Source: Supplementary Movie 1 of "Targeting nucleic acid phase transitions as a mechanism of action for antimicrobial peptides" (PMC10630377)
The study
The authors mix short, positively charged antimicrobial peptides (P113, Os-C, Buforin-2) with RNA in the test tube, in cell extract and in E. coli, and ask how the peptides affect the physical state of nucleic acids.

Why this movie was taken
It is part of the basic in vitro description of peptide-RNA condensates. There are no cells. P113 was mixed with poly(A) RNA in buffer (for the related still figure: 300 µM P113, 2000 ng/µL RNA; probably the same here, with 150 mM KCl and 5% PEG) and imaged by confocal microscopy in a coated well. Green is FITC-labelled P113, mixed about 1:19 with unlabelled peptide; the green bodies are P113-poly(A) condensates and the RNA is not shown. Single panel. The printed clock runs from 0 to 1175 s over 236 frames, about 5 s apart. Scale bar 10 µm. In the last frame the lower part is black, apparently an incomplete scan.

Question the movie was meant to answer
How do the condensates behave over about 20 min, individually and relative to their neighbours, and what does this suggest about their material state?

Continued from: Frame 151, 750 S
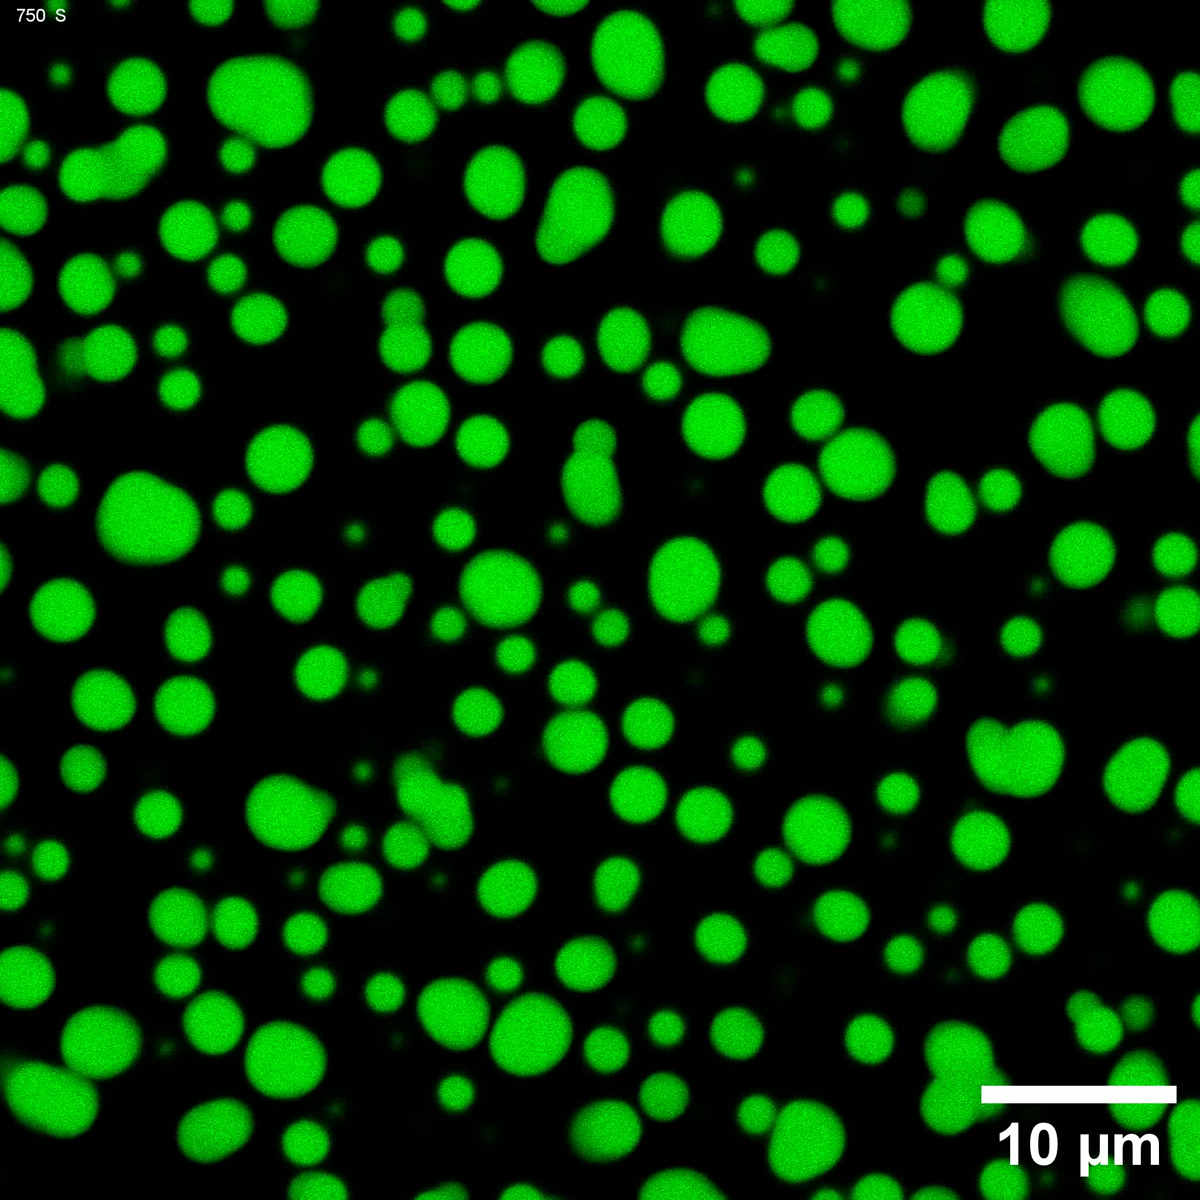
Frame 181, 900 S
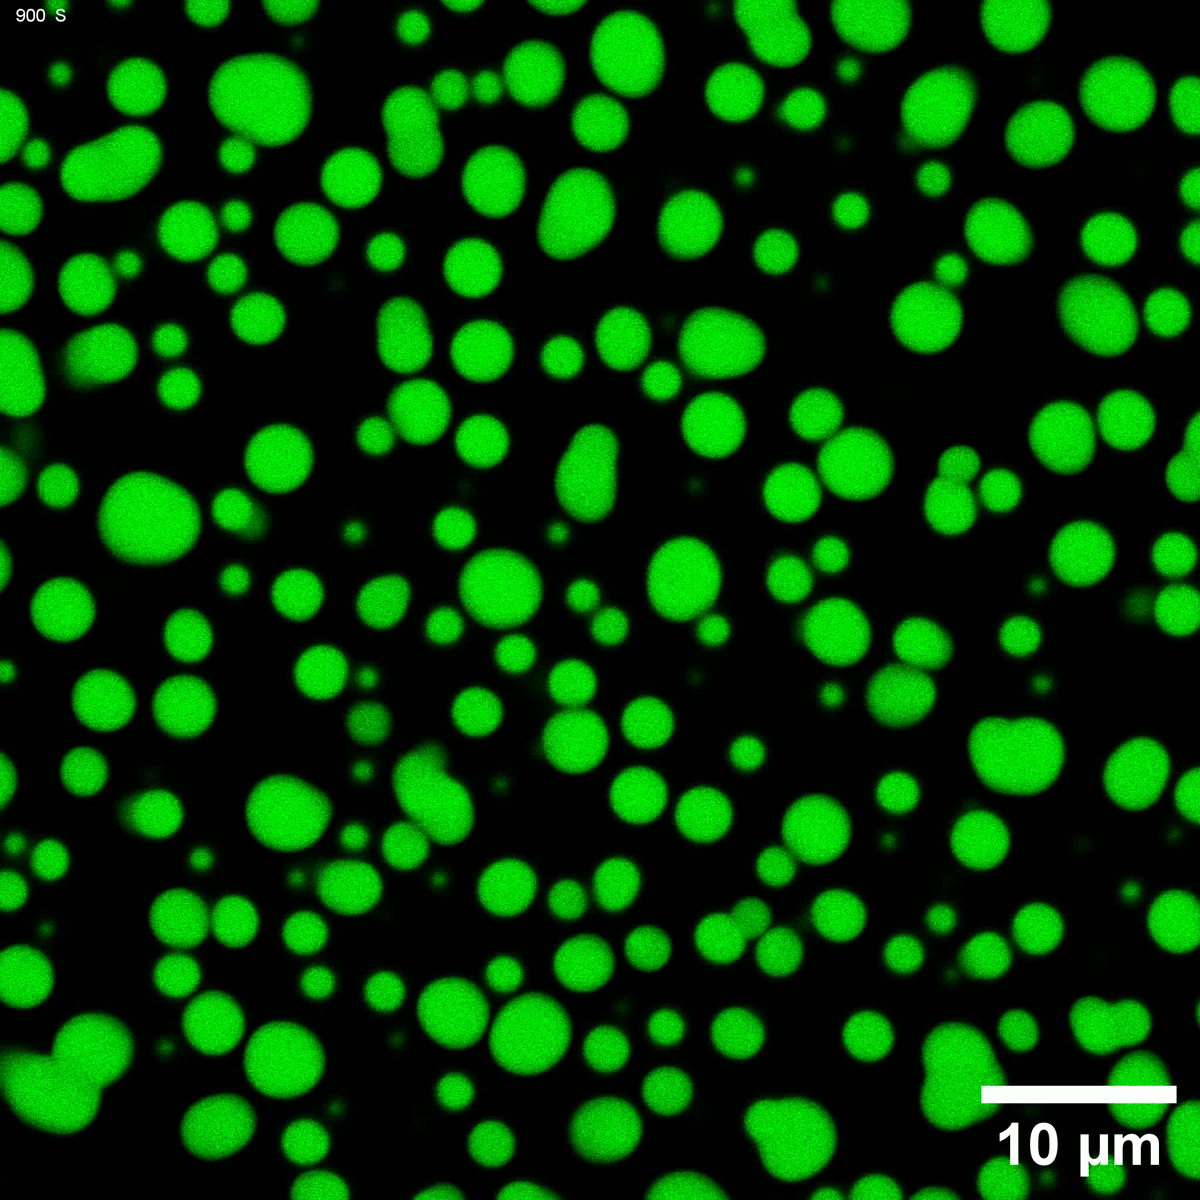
P113-poly(A) condensates still fuse at 15 min, and the fusion now includes two of the larger residents. At the lower-left edge, bodies about 4 to 5 µm across, separated by a thin gap at 750 s, join abruptly at about 800 s and share a broad neck by 900 s. Old condensate surfaces can therefore still merge, which argues against a hardened skin. The gap stayed for minutes and then closed within about 10 s, as expected if a trapped film of solution thinned and ruptured, although material landing on the left-hand body may have helped.

Relaxation continues elsewhere: the bridged upper-left body becomes a smooth bean, the lobed pair left of centre becomes a capsule, and the large three-lobed body at the right loses much of its notch. At lower right, a dim newcomer brightens, joins a small cluster by about 810 s and is still forming lobes with it at 900 s.

The upright touching pair and the two large low-centre neighbours remain separate, so nearness is still not sufficient for fusion. Isolated droplets that began as ovals are now within about 5% of round, so surface tension completes its work where nothing new lands.

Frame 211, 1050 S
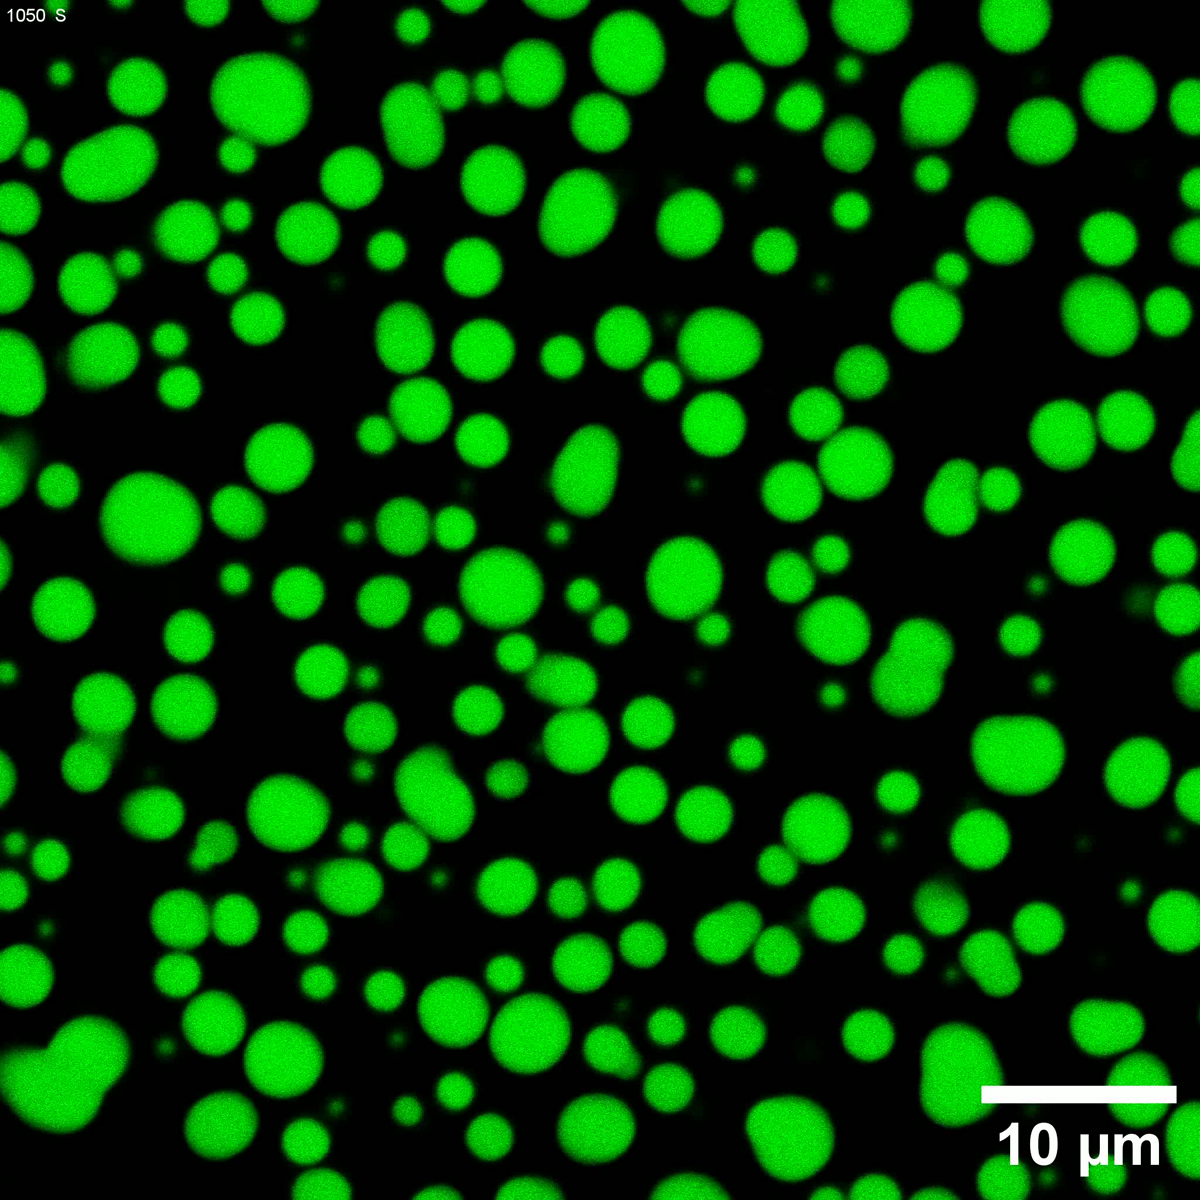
P113-poly(A) condensates still join and flow at 17.5 min, and relaxation time appears to increase with size, as expected if surface tension is pulling against viscosity. The small lobed cluster at lower right becomes a capsule and the three-lobed body at the right loses its notch. The much larger fused pair at the lower-left edge smooths its lower side but keeps a deep upper notch. A touching pair right of centre joins at about 945 s and is one waisted body by 1000 s, so there is still no clear sign of hardening.

A newcomer right of centre supports weak early adhesion: dim and elongated at about 950 s, it shifts roughly 2 µm toward residents over the next 50 s, rounds up, then stops without fusing. It has probably settled and stuck to the well.

Bridging recurs at left, where dim material settles between two droplets. It is not guaranteed, though: the upper member of the central upright touching pair absorbs a landing but remains distinct from the lower. The two large low neighbours also stay separate.

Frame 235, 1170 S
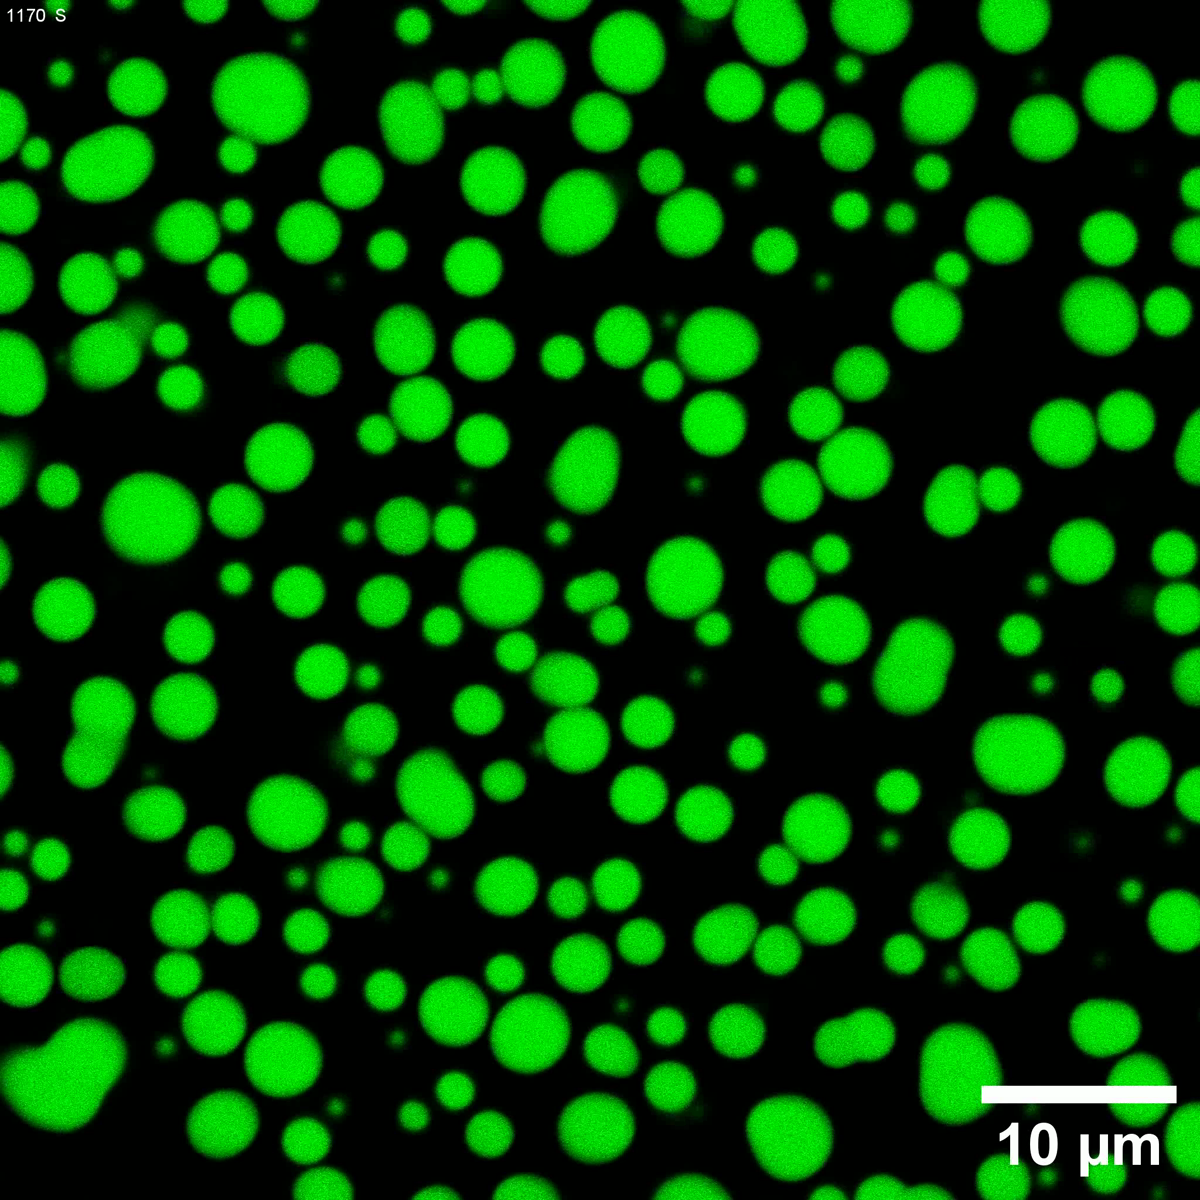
P113-poly(A) condensates still behave as viscous liquids at 19.5 min. Surface tension has nearly erased the waist of the fused body right of centre, about 200 s after it joined at 945 s. Allowing for its size, about 5 µm long, that matches bodies fused earlier, so viscosity has not obviously risen. The larger fused pair at the lower-left edge also makes its remaining notch shallower, and the waisted body near the right side rounds to an oval. At left, the bridge between two droplets fills into a continuous neck.

Sedimentation is still feeding the layer, more slowly than in the first minutes. Newcomers beside a small central droplet and low right of centre join residents within about 15 to 40 s of appearing, but keep their waists about a minute later, so joining precedes rounding. Another newcomer, upper left of centre, brightens while wandering about half a micrometre, then holds its place within seconds, as if it adheres soon after landing.

The central touching pair and two large low neighbours never fuse. The condensates are therefore fluid inside, and what limits fusion is probably adhesion that holds neighbours in place together with trapped solution films, though local gelation or slower exchange of molecules cannot be excluded without measuring recovery after bleaching.

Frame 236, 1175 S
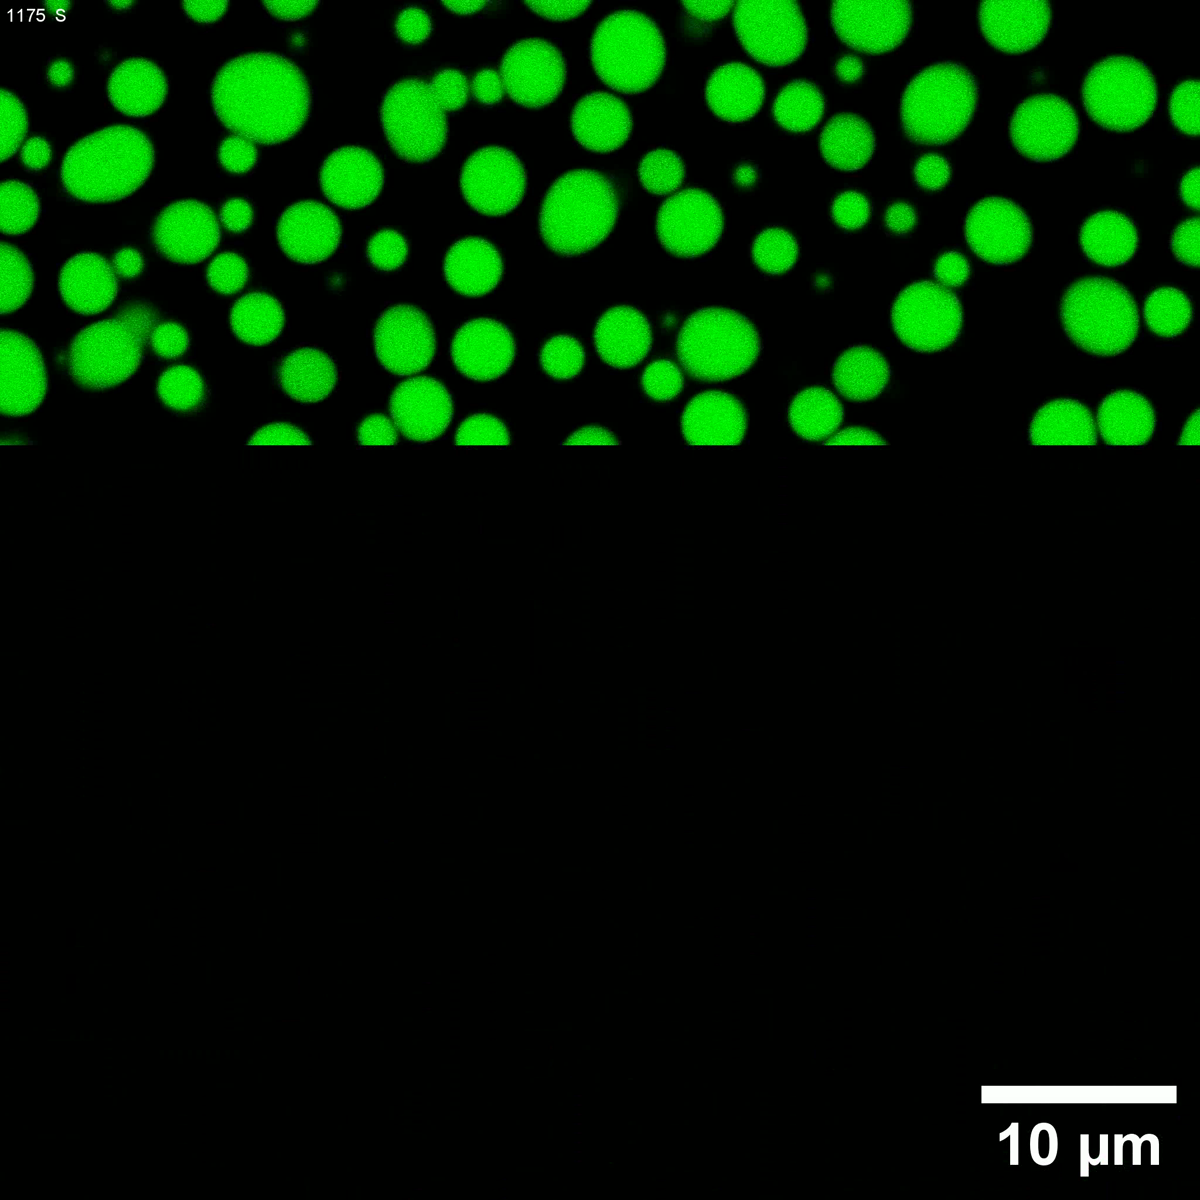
P113-poly(A) condensates are essentially unchanged over these 5 s, as expected for droplets that need a minute or more to round up. The scan stops about a third of the way down, so the lower bodies were not recorded, rather than dissolved; nothing can be concluded about the fused pair at the lower-left edge or the unfused pairs.

In the scanned part, an oval at upper left now joins the small droplet at its shoulder. Peptide signal in the dark gap between them, steady for the previous minute, rises close to the level inside the droplets, while gaps between other neighbours do not change. The solution film probably broke within one frame interval, far faster than the flow that rounds the body afterwards, but no later frame can confirm it. The newcomer upper left of centre now stays in place beside its neighbour without joining it, so it has probably adhered to the well.

Overall, the film supports viscous, coalescing liquid condensates with no visible hardening over 20 min, though shape alone cannot show how freely peptide and RNA exchange.

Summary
P113, a short cationic peptide, and poly(A), a long polyanion, bind each other at many sites and separate into a peptide-rich dense phase; poly(A) is inferred to be inside, since only FITC-P113 is visible. Condensates already exist at clock 0, mostly round and about 1 to 4 µm across, with some ovals and lobed bodies. Further droplets, probably sedimenting from solution, land dim, brighten and raise the covered area from about 12% to 35%. Landings are most frequent between 150 and 300 s; after about 450 s the number stays near 170 while cover still grows, so fusion roughly balances arrival. Joined bodies slowly lose their waists: the peanut at left is an oval by 150 s, and the three-lobed body at left, present at 300 s, is nearly round by 750 s. Isolated ovals also become almost circular by about 600 to 750 s. Two large lower-left residents separated by a thin gap at 750 s join abruptly at about 800 s and are still notched at 1050 s. Some close pairs never fuse. At 1175 s only the top third was scanned.

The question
The condensates behave as viscous liquids that coalesce. Individually, they relax toward circles at a rate that does not slow: elongation decays with a time of about 70 s per µm of diameter, the same for bodies formed in the first 100 s and after 600 s, and longer for larger bodies. With neighbours, many fuse on contact, including late fusion of large residents (about 800 s), which argues against hardening or a skin within 20 min. In the companion movies, elongated OsC and Buforin-2 bodies keep about half or more of their elongation after 300 s and some stay angular, against about 30% for P113, so lasting distortion would have been noticed here. The movie answers clearly that they fuse and flow, but only partly defines their material state. The central upright pair stays separate from 0 to 1170 s, so adhesion to the well, trapped solution films or local gelation may still block contact. Molecular exchange is untested; photobleaching recovery would measure it.

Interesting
First, small droplets do not shrink beside larger ones, for example next to the large upper-right droplet from 0 to 1175 s; they look wider and brighter with time. This is opposite to Ostwald ripening and could mean that dissolved or very fine material is still being taken up. A slow focus change could also cause it, since droplet edges sharpen and even large droplets brighten by about 20%. I am sure of the persistence, not of growth. Dilute-phase concentrations and volumes from z-stacks would test this.

Second, close pairs can stay unfused for minutes, then join within about 10 s, sometimes bridged by incoming material, as at upper left near 665 to 700 s, and sometimes with no newcomer seen, as low left of centre at 655 to 685 s. Adhesion may hold droplets just apart, or surface charge may stabilise the film. Confidence is moderate, because one plane can hide gaps. Changing salt, charge ratio or coating, with 3D imaging, would help.

Third, rounding is slow for so short a peptide: in optical-trap fusions of four other condensates, droplets of 3 µm radius relaxed in about 0.03 to 1.8 s (PMC8514506). Adenine bases stack more strongly than uracil (PMC11839098), so long poly(A) may set the viscosity, but wall drag and low surface tension could also contribute. The slowness is fairly certain, the cause a guess. Comparing poly(U) and RNA lengths in suspended droplets would separate these.

